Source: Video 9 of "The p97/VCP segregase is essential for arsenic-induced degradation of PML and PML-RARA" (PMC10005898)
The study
The authors treat cultured human cells with arsenic, a drug used against acute promyelocytic leukemia, and test what the p97/VCP segregase (an ATPase that pulls ubiquitinated proteins out of larger structures) and its cofactors do in the response of the PML protein.

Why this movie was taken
It is one of a set comparing siRNAs against p97 or single cofactors with non-targeting siRNA. Here U2OS cells lacking their own PML and expressing YFP-tagged PML (isoform V) received siRNA against NPLOC4 (NPL4), a p97 cofactor, for 2 days, then 1 μM arsenic. Green is YFP-PML; the green spots are PML nuclear bodies. No other marker is shown, so nuclear and cell outlines are not labelled. Single panel, widefield, 37°C; 5 z-planes 2 µm apart, deconvolved and shown as a maximum projection. One frame every 15 min for 9.75 h after arsenic; no clock is printed. Scale bar 5 µm.

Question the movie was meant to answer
In arsenic-treated cells given NPLOC4 siRNA, what happens over time to the number, size and brightness of the YFP-PML bodies, if anything?

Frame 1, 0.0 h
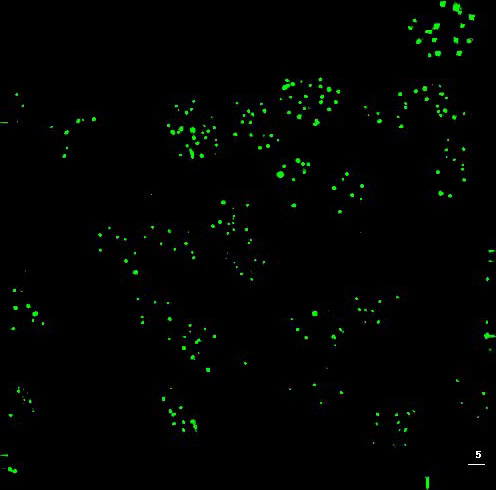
PML nuclear bodies are condensates built from PML, which recruits partner proteins through SUMO. From other work, arsenic binds PML's cysteine-rich regions and drives its assembly and SUMO modification. The ubiquitin ligases RNF4 and TOPORS read the SUMO and add ubiquitin, p97 pulls ubiquitinated PML out of the body, and proteasomes then degrade it (PMC12002637). NPLOC4, paired with UFD1, normally helps p97 grip and unfold ubiquitin-tagged substrates. If that pair does the job here, depletion should leave bodies persisting; if another cofactor suffices, they should still shrink or disappear.

At the start of the arsenic series, these cells hold an ample stock of assembled YFP-PML, about 240 resolvable bodies in the field. The bodies form groups about the width of a nucleus, probably one nucleus each, with a handful of bodies in some and around thirty in others. Most are about a micrometre across, a few near two, and the surrounding nucleoplasm is dark, so visible PML is concentrated in bodies. The hollow PML shell known from super-resolution work is too small to see here. About a quarter of the bodies peak near the display's ceiling, so early brightness changes in the largest could be missed. The frame cannot show how completely NPLOC4 was depleted.

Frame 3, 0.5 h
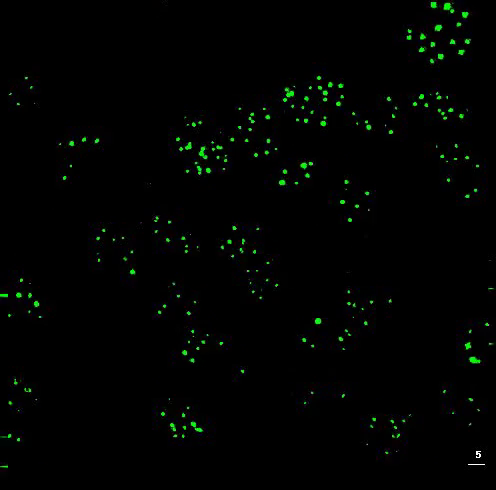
The PML bodies persist through the first half hour of arsenic, and the main change is rearrangement within nuclei. Most groups can be followed as the nuclei drift and turn, keeping a similar complement of bodies, with no general shrinking. This is too early to say whether NPLOC4 matters, because SUMO and ubiquitin chains must probably build up before much PML is degraded.

In one nucleus near the middle, two neighbouring bodies draw together and then appear as a single larger one, which suggests fusion, although one lying over the other in the projection could look the same. In the nucleus just below, several tiny bodies give way to fewer, closely paired ones. Such coalescence fits arsenic making PML more adhesive, but bodies also meet and fuse without the drug. An isolated body near the first nucleus disappears within 15 min; it may have left the imaged depth, so I would not call it degradation. The nucleoplasm stays dark, so there is no visible release of PML.

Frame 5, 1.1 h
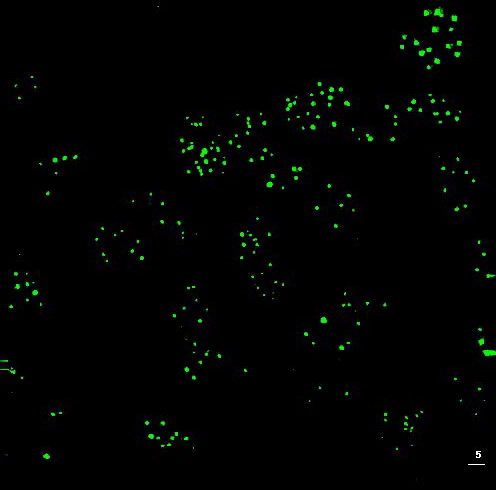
The YFP-PML bodies are still largely intact after about an hour of arsenic, with no clear population-wide loss in number or size. The nucleus at the upper edge keeps most of its large bodies, and the crowded nuclei below it stay densely populated. From other work, arsenic-induced SUMO modification of PML is usually well under way by now, while degradation takes hours, so this persistence probably reflects the early phase and cannot yet be credited to NPLOC4 loss.

Near the middle, a large body beside a smaller one becomes two of similar size, and a tight clump in the crowded nucleus above resolves into separate bodies. Separation or rotation of overlapping bodies explains both more simply than PML extraction, and it weakens the case for reading apparent mergers as fusion. Nuclei also travel several micrometres, so the cells remain motile and bodies move in and out of view. The nucleoplasm stays dark.

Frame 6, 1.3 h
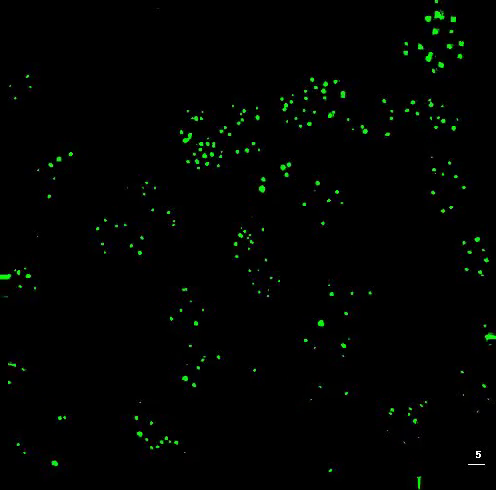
PML bodies are still being rearranged rather than cleared. Most nuclei keep a similar complement of bodies at similar sizes, so there is no sign yet of bulk PML degradation, and the lack of loss says little about NPLOC4 this early.

In the crowded nucleus, the large central cluster gives way to separate, more evenly spaced bodies, while bodies at or just beyond its edge draw into an elongated pair. Two bodies in the neighbouring crowded nucleus also come into contact. Such contacts may precede fusion, but with nuclei turning, overlap in the projection remains as likely.

Near the middle, a group of three and an adjacent large-small pair persist, and a tiny body beside the pair drops out. One lost speck could reflect disassembly or movement out of the imaged depth. The largest body in a nucleus near the left edge also looks smaller, but its neighbours do not vanish together. The apparent gain at the right edge is a nucleus moving into view, not new body assembly.

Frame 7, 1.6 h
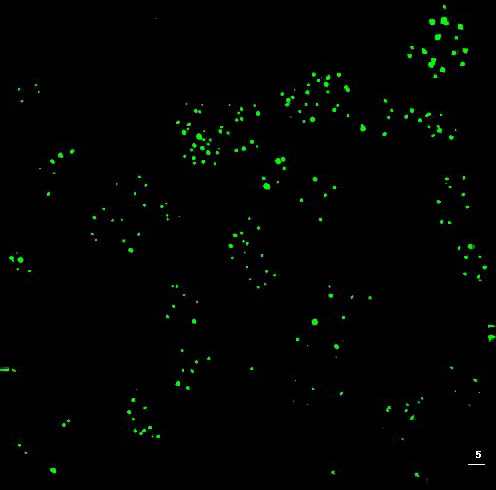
PML bodies are still being regrouped, with no abrupt clearance after about an hour and a half of arsenic. Nearly every nucleus keeps its recognisable set of bodies at similar sizes, and the nucleoplasm stays dark. The field now holds about 14% fewer resolvable bodies than at the start, but contacts between bodies and cells slipping out of view account for some of that. If NPLOC4 matters, it should show as the pace of any fall from here.

Just beside the crowded nucleus right of centre, a small body and its larger neighbour become one bigger, slightly lobed body, while the large body at that nucleus's edge now resolves into a touching pair. Contact or fusion could explain the first and rotation the second. Near the left edge, a nucleus with about six bodies now shows four. It has slid toward the edge, and the body that touched the edge of view is gone, so exit explains at least part of the drop better than coalescence. Its large body looks bigger than at 1.3 h, so neither size change is secure.

A tiny body is again visible beside the large-small pair near the middle, so its earlier loss was probably movement out of view, not disassembly. The nucleus to its right loses its two smallest bodies but keeps five, which needs the same caution.

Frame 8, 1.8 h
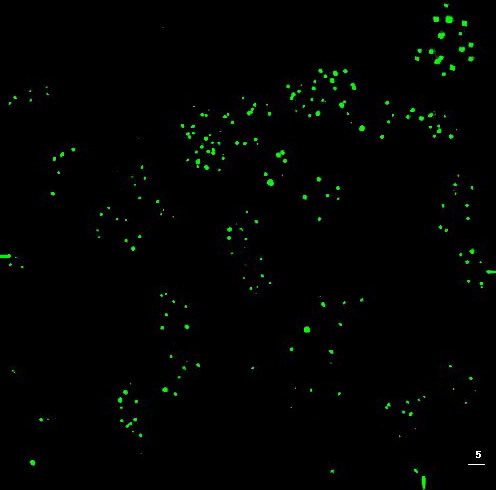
PML bodies begin to thin out slowly at 1.8 h: about 17% fewer are resolvable than at the start and their total area is down by about 12%, while most nuclei keep a recognisable set. A nucleus leaving at the left edge contributes, but the crowded nucleus left of centre, fully in view, also holds less body area than at 1.6 h. That could be early PML loss, contact between bodies or rotation, and the nucleoplasm stays dark, so no released PML is visible.

The large body of the large-small pair near the middle changes from slightly lobed to rounder, as a cohesive, partly fluid body would after fusing, though a turn could also do this. The single body beside the crowded nucleus right of centre stays single, giving modest support to the merger suggested at 1.6 h. In the crowded nucleus left of centre, the largest body looks smaller while two bodies below it touch, and a neighbouring nucleus draws several bodies into a chain. Rearrangement explains most of these mixed changes in individual bodies.

The nucleus right of the middle pair again shows a small sixth body, so part of its earlier loss was probably movement out of view. At the left edge, the largest body is now cut off by the edge of view, as cells keep moving.

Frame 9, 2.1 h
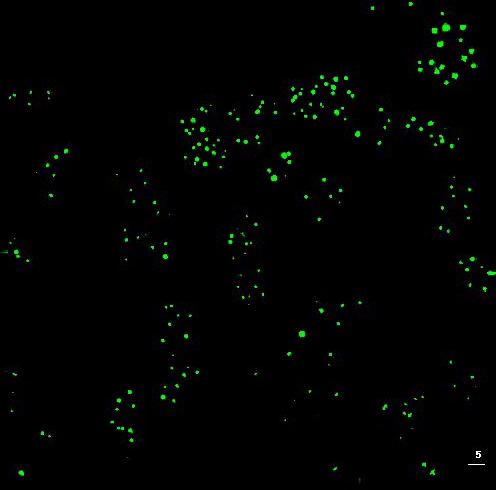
PML bodies hold steady over this quarter hour of arsenic, with the visible stock still about an eighth below its starting number and area at two hours. Most nuclei that can be followed keep nearly the same set of bodies, and the nucleoplasm stays dark. PML removal, if under way, is therefore slow in these cells, and this interval alone does not separate slow removal from rearrangement.

The touching pair at the edge of the crowded nucleus right of centre separates into two bodies, so that contact did not lead to stable fusion. By contrast, the body beside this nucleus stays single and round, consistent with the merger suggested at 1.6 h. Two bodies in the crowded nucleus left of centre look larger, but coalescence cannot be told from overlap.

Cell movement is the strongest change: one nucleus left of centre shifts nearly 10 µm while keeping most of its bodies. The largest body at the left edge returns to view, and two bodies enter at the top, so neither gain indicates new assembly.

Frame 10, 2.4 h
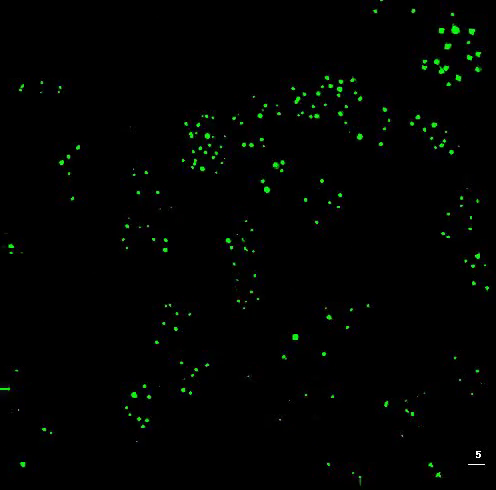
PML bodies are declining only slowly at 2.4 h: number and total area are each about 15% below the start, while most followed nuclei keep most of their bodies. In the companion non-targeting siRNA movie, arsenic has removed about a third of both by this time, so this is the first sign that loss is slower with NPLOC4 siRNA, though it rests on one field each. SUMO and ubiquitin chains are probably building up on PML, but YFP cannot report them.

The clearest possible coalescence is in the ring-like nucleus at lower left. As it moves about 5 µm and turns, it goes from nine distinct bodies to eight, one clearly larger; fusion fits, but overlap would look the same. The body beside the crowded nucleus right of centre stays single and round for a fourth frame, further supporting that merger. That nucleus's own large lower body looks smaller without a matching change in its neighbours, so I would not call it extraction.

The group of three and the large-small pair near the middle shift together, probably in one nucleus. The tiny body beside the pair disappears again, and given its history, that is not evidence of degradation. Gains at the lower edge probably reflect a cell entering view.

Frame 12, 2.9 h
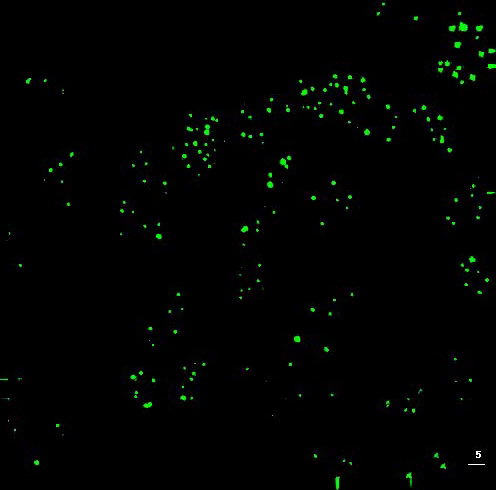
PML bodies now appear to be coalescing in a few nuclei: about 20% fewer are resolvable than at the start, while their total area is down only about 11%. In the ring-like nucleus at lower left, three neighbouring bodies first crowd together, then form one elongated, lobed body. That stepwise approach makes fusion likelier than chance overlap. The large body on the other side of this nucleus now looks smaller, so the merger suggested at 2.4 h is less secure.

In the elongated nucleus below the large-small pair, two bodies also touch and then appear as one larger body. The crowded nucleus left of centre has fewer resolvable small bodies, but its total body area has not fallen, so merging or overlap explains this better than loss.

The nucleus right of the middle pair keeps all six bodies, and the nucleoplasm stays dark. Arsenic-driven PML adhesion probably favours fewer, larger bodies, so a falling count alone would not show degradation; loss of number together with total area would.

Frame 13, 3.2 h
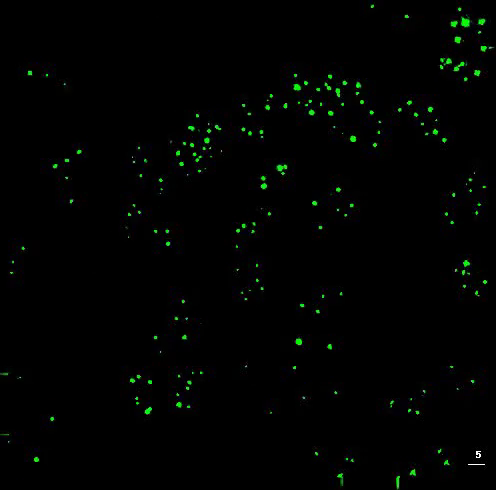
Most PML bodies remain assembled at 3.2 h, and contact between them leads to lasting merger only some of the time. In the elongated nucleus below the large-small pair, the larger body I read as a possible merger at 2.9 h is now two adjacent bodies, so that was probably overlap or brief contact. The ring-like nucleus at lower left instead keeps its elongated, lobed body while its other five hold their arrangement, which strengthens the case for coalescence there.

In the nucleus to the right of the crowded one, a two-lobed body becomes a single rounder one. Rounding after fusion fits a partly fluid condensate, but rotation could look the same.

Clearance is slow and uneven, not absent: across the field about a fifth of the bodies and 15% of their area have gone since the start, while the nucleus right of the middle pair keeps its six bodies and the round body beside the crowded nucleus stays large.

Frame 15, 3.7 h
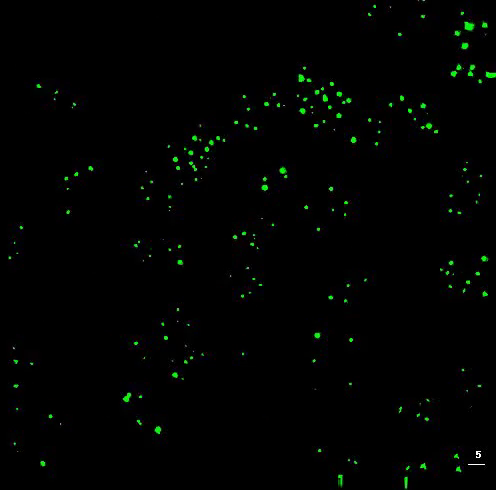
PML bodies are now coalescing more convincingly, while the visible stock keeps shrinking slowly, to about three quarters of its starting number and four fifths of its area. In the ring-like nucleus at lower left, the elongated body formed at 2.9 h rounds up as the nucleus moves several micrometres. Across the ring, two bodies close in and end as one two-lobed body. Near the middle, the largest of the group of three absorbs its touching neighbour, or comes to overlap it, by 3.4 h, and is rounder at 3.7 h. Contact, lobing and then rounding is what a cohesive, still partly fluid condensate would do. Arsenic could favour this by making PML more adhesive, though nothing here ties it to NPLOC4 loss. Coalescence lowers the count but cannot by itself remove PML signal, and total signal is also about 18% down.

The nucleus right of the middle pair still holds six bodies. Several look slightly smaller, a change too small to call degradation. The large round body beside the crowded nucleus persists, and the nucleoplasm stays dark. Bodies appearing at the left and right edges come from nuclei moving into view.

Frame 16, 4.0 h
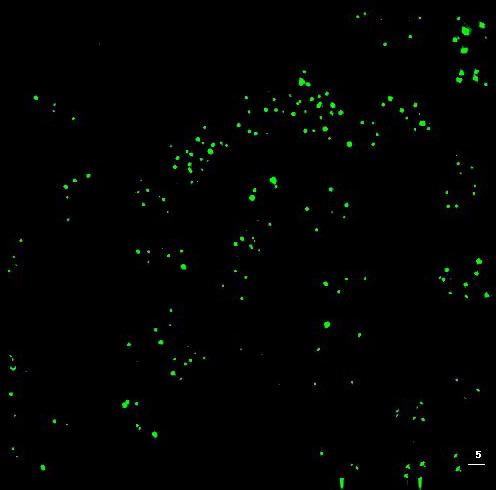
PML bodies are being lost gradually at 4 h: about a quarter have gone, with a fifth of their total area, since arsenic began. The crowded nucleus left of centre, fully in view, shows it within one cell, with about a third fewer bodies and less body area than at the start. That fits slow PML extraction and degradation, with merging adding to the fall in number. The nucleus right of the middle pair keeps all six bodies for another interval. Its larger ones have not kept shrinking, so the slight decrease I noted at 3.7 h was probably frame-to-frame variation.

The likely mergers are lasting. Near the middle, the absorbed member of the former group of three does not reappear as that group and the large-small pair shift about 3 µm together. At lower left, the rounded body stays single and becomes more compact, while the two-lobed body across the ring has not rounded up. Cohesion in these condensates therefore seems to outlast initial contact.

Below the elongated nucleus, a group of about six small bodies now shows about four. Small bodies could be cleared first, but earlier ones have returned to view.

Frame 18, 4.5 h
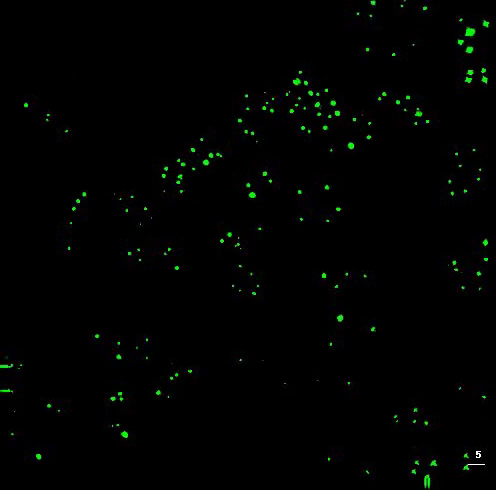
PML bodies keep declining at 4.5 h, with about 30% fewer than at the start and a quarter less total area. The crowded nucleus left of centre is down to about half its starting bodies, so the fall is not just cells leaving view. A few large bodies also lose size abruptly. Near the middle, the likely merged body shrinks sharply within 15 min and stays smaller, while the large body of the adjacent pair does not. The largest body in a nucleus to the left also shrinks. PML extraction could do this, but neighbours are mostly spared and no local release is visible, so separation of overlapping bodies or a shift between imaged planes is at least as likely.

In the nucleus right of the middle pair, the smallest of six bodies fades, then disappears, consistent with disassembly but not proof of it. The group below the elongated nucleus is back to about six bodies, so its drop at 4.0 h was not lasting clearance. At lower left, the two-lobed body separates, so that contact did not become fusion; the rounded body remains single.

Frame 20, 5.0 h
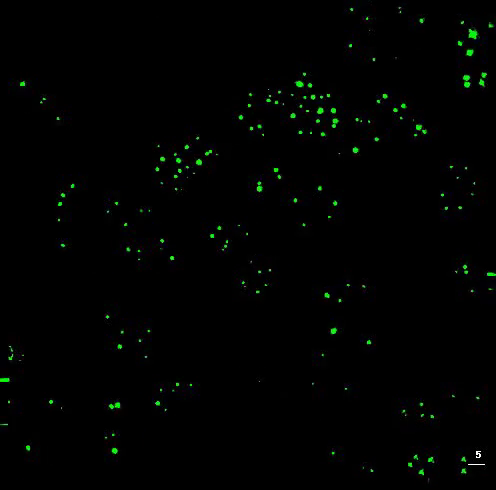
PML bodies have fallen to about 70% of their starting number and area by 5 h, so clearance is under way but incomplete. In the companion non-targeting siRNA movie, arsenic has by now removed more than half of both, so loss is slower here, as expected if NPLOC4 helps p97 extract PML. The smallest bodies account for many of the visible losses in this interval. In the lower middle, about five tiny, widely spaced bodies fade over two frames and two are gone. A tiny body beside the crowded nucleus right of centre also dims stepwise. Small bodies hold little PML, so gradual extraction or degradation would erase them first; drift out of the imaged depth remains possible for single ones.

Larger bodies are still rearranging. In the crowded nucleus right of centre, one lobed body becomes larger and rounder, suggesting coalescence, while another pair meets at 4.7 h and parts again. At lower left, the bodies I called separated at 4.5 h crowd back into a touching pair, so their contact is repeated and fusion there remains open.

The nucleus near the right edge keeps all eight bodies while moving about 4 µm, and the large round body beside the crowded nucleus persists, so loss is uneven between nuclei.

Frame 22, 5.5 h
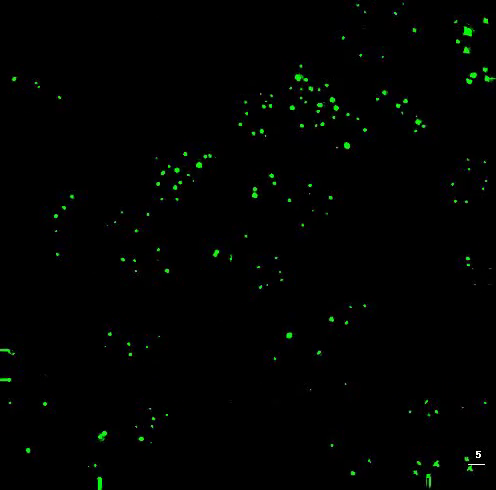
The PML stock continues its slow decline at 5.5 h, to about two thirds of its starting number and area, although individual bodies are poor witnesses. The upper body near the middle, which shrank at 4.5 h, regains its larger size at 5.3 h and then looks smaller again, so a shift between imaged planes or overlap explains it better than PML extraction. The nucleus to its right shows two tiny bodies beside its five, so the speck lost at 4.5 h may not have disassembled. Loss looks more plausible for the tiny bodies at lower middle, where the remaining three dim further and one is barely visible.

In the elongated nucleus below the large-small pair, two bodies approach and become one elongated body, a possible fusion that needs to last, given the earlier false merger. The touching pair at lower left draws closer into one two-lobed body, strengthening the case for cohesion. A large body appears near the lower edge at lower right within 15 min while its neighbours stay in place; that is too fast for new assembly, so a moving cell probably carried it into view. The right-edge nucleus keeps all eight bodies.

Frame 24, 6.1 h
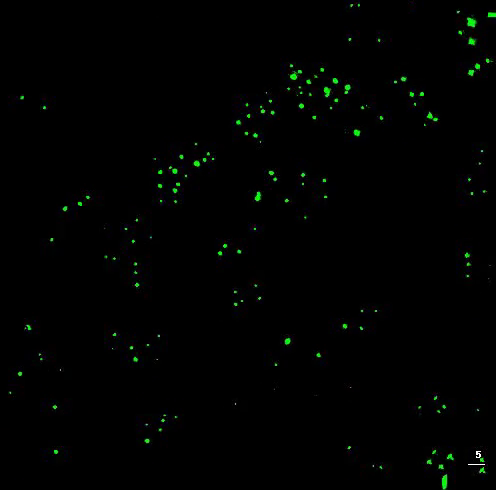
PML bodies have dropped to about 60% of their starting number by 6.1 h, and cells leaving view now add to the loss within nuclei. The right-edge nucleus drops from eight bodies to five, but it moves about 5 µm outward and the five match its inner members. The two-lobed body at lower left becomes one broader body at 5.8 h, then vanishes along with its companions after they drift toward the lower edge. Exit is likelier than clearance of so large a body within 15 min. The crowded nucleus left of centre, by contrast, stays in view and holds about half the bodies it started with, which exit cannot explain.

Coalescence remains selective: the possible fusion in the elongated nucleus has come apart into two bodies, while the lower touching pair near the middle becomes one elongated body.

Loss of individual small bodies is patchy. The speck beside the large round body dims almost to nothing while its neighbour persists. At lower middle, however, four specks remain visible, weakening the clearance I suggested there. With NPLOC4 siRNA, most large bodies are so far spared.

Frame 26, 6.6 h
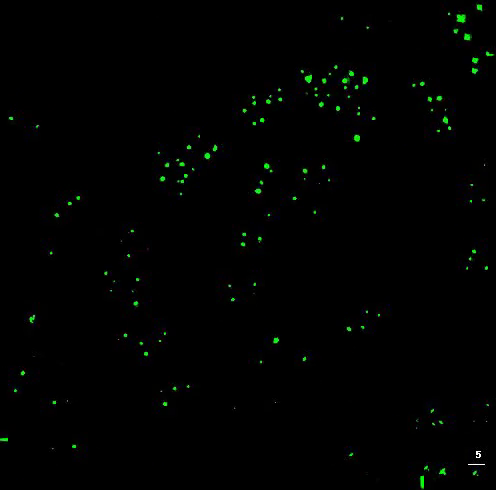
PML bodies are down to little more than half their starting number by 6.6 h, with about 40% of their total area gone, and the smaller ones are becoming harder to detect in several nuclei. The nucleus right of the middle pair keeps its larger bodies while two small members dim. Below the elongated nucleus, about five bodies become four, then three plus a faint speck, and the speck beside the large round body is lost while that body persists. Gradual PML extraction or degradation would remove such small stocks first. This group has recovered before, however, and different specks come and go at lower middle, so moving out of the imaged depth remains an alternative for single bodies.

Contact still often fails to become fusion: the body near the middle that I read as coalescing at 6.1 h separates into two.

A lower-left nucleus travels roughly 12 µm within 15 min and goes from about six visible bodies to four, so its loss is insecure. Slow clearance of small bodies with large ones spared would fit impaired p97 function, but also normal, size-dependent timing.

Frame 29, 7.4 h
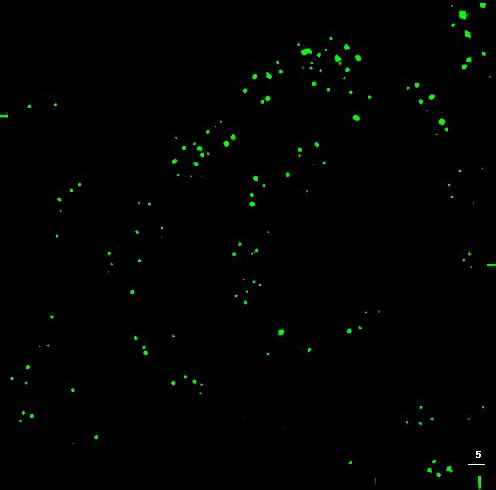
The decline of YFP-PML bodies pauses between 6.6 and 7.4 h, with number and total area steady at a little under 60% of the start, while larger bodies continue to coalesce. In the nucleus left of the crowded one, two small neighbours become one elongated body at 6.9 h, which then stays single and rounds up, the sequence expected of a cohesive, partly fluid condensate. The largest body in the crowded nucleus becomes two-lobed over the same period but has not rounded.

Two isolated small bodies, one below the large-small pair and one below the nucleus to its right, dim gradually while larger neighbours persist, and the lower-middle specks are almost gone. Slow PML extraction or degradation would fit, as would movement out of the imaged depth. The group below the elongated nucleus is back to six bodies, so its decline at 6.6 h was not clearance.

The crowded nucleus moves about 6 µm and keeps its larger bodies. Since the start, the smallest bodies have fallen by about half but those above about 1.5 µm by less than a fifth, so loss with NPLOC4 siRNA falls mainly on small bodies, with likely mergers replenishing some large ones.

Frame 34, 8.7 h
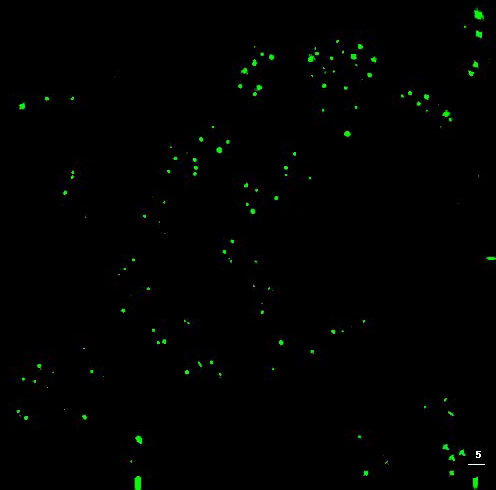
Loss of PML bodies resumes by 8.7 h and leaves about half the starting number, with most large ones persisting. In the nucleus near the right edge, below the curved row of bodies, three clear small bodies dim over successive frames and are almost gone by 8.7 h. The isolated speck below the nucleus right of the middle pair also fades steadily and is gone by 8.4 h. That nucleus keeps four smaller-looking bodies, and the crowded nucleus left of centre falls from about sixteen to eleven, losing mainly specks. Gradual fading across separate nuclei fits slow PML extraction and degradation. Focus could contribute, but bleaching is an unlikely main cause, because untreated cells filmed the same way keep their bodies.

In the crowded nucleus left of centre, one large body shrinks by 7.6 h and stays small beside its intact neighbour, so size does not guarantee protection. The large round body right of centre persists. With NPLOC4 siRNA, clearance therefore proceeds, though it is slower than with non-targeting siRNA, where only about a quarter of the bodies remain at this time; residual NPLOC4 or another p97 cofactor could support it. Large bodies at the left and lower edges enter with moving cells.

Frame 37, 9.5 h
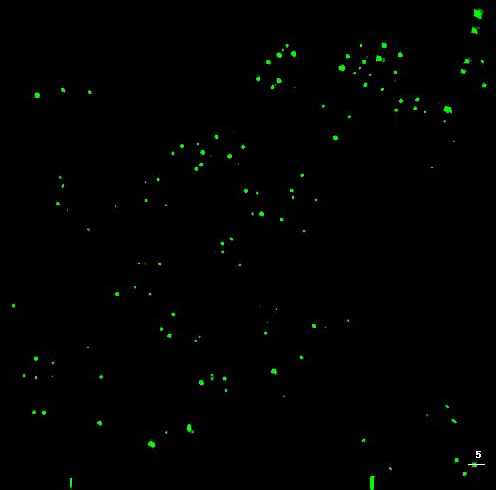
The visible YFP-PML stock is down to about half by 9.5 h, but some single small-body losses I described prove reversible. The isolated speck below the nucleus right of the middle pair, which I called gone by 8.4 h, returns faintly and is clear again by 9.5 h; the one below the large-small pair also vanishes at 9.0 h and returns. Movement through the imaged depth explains both better than PML extraction, although reassembly is possible. The dim bodies below the curved row remain faint specks, so partial clearance there stays plausible.

In the curved row, the largest body and its neighbour draw together into one larger, lobed body, so these condensates probably remain cohesive. The large round body right of centre looks slightly smaller but persists, and the crowded nuclei keep most of their larger bodies.

With NPLOC4 siRNA, many large bodies thus outlast more than nine hours of arsenic while the total falls by half. That fits p97-dependent extraction being impaired but not abolished.

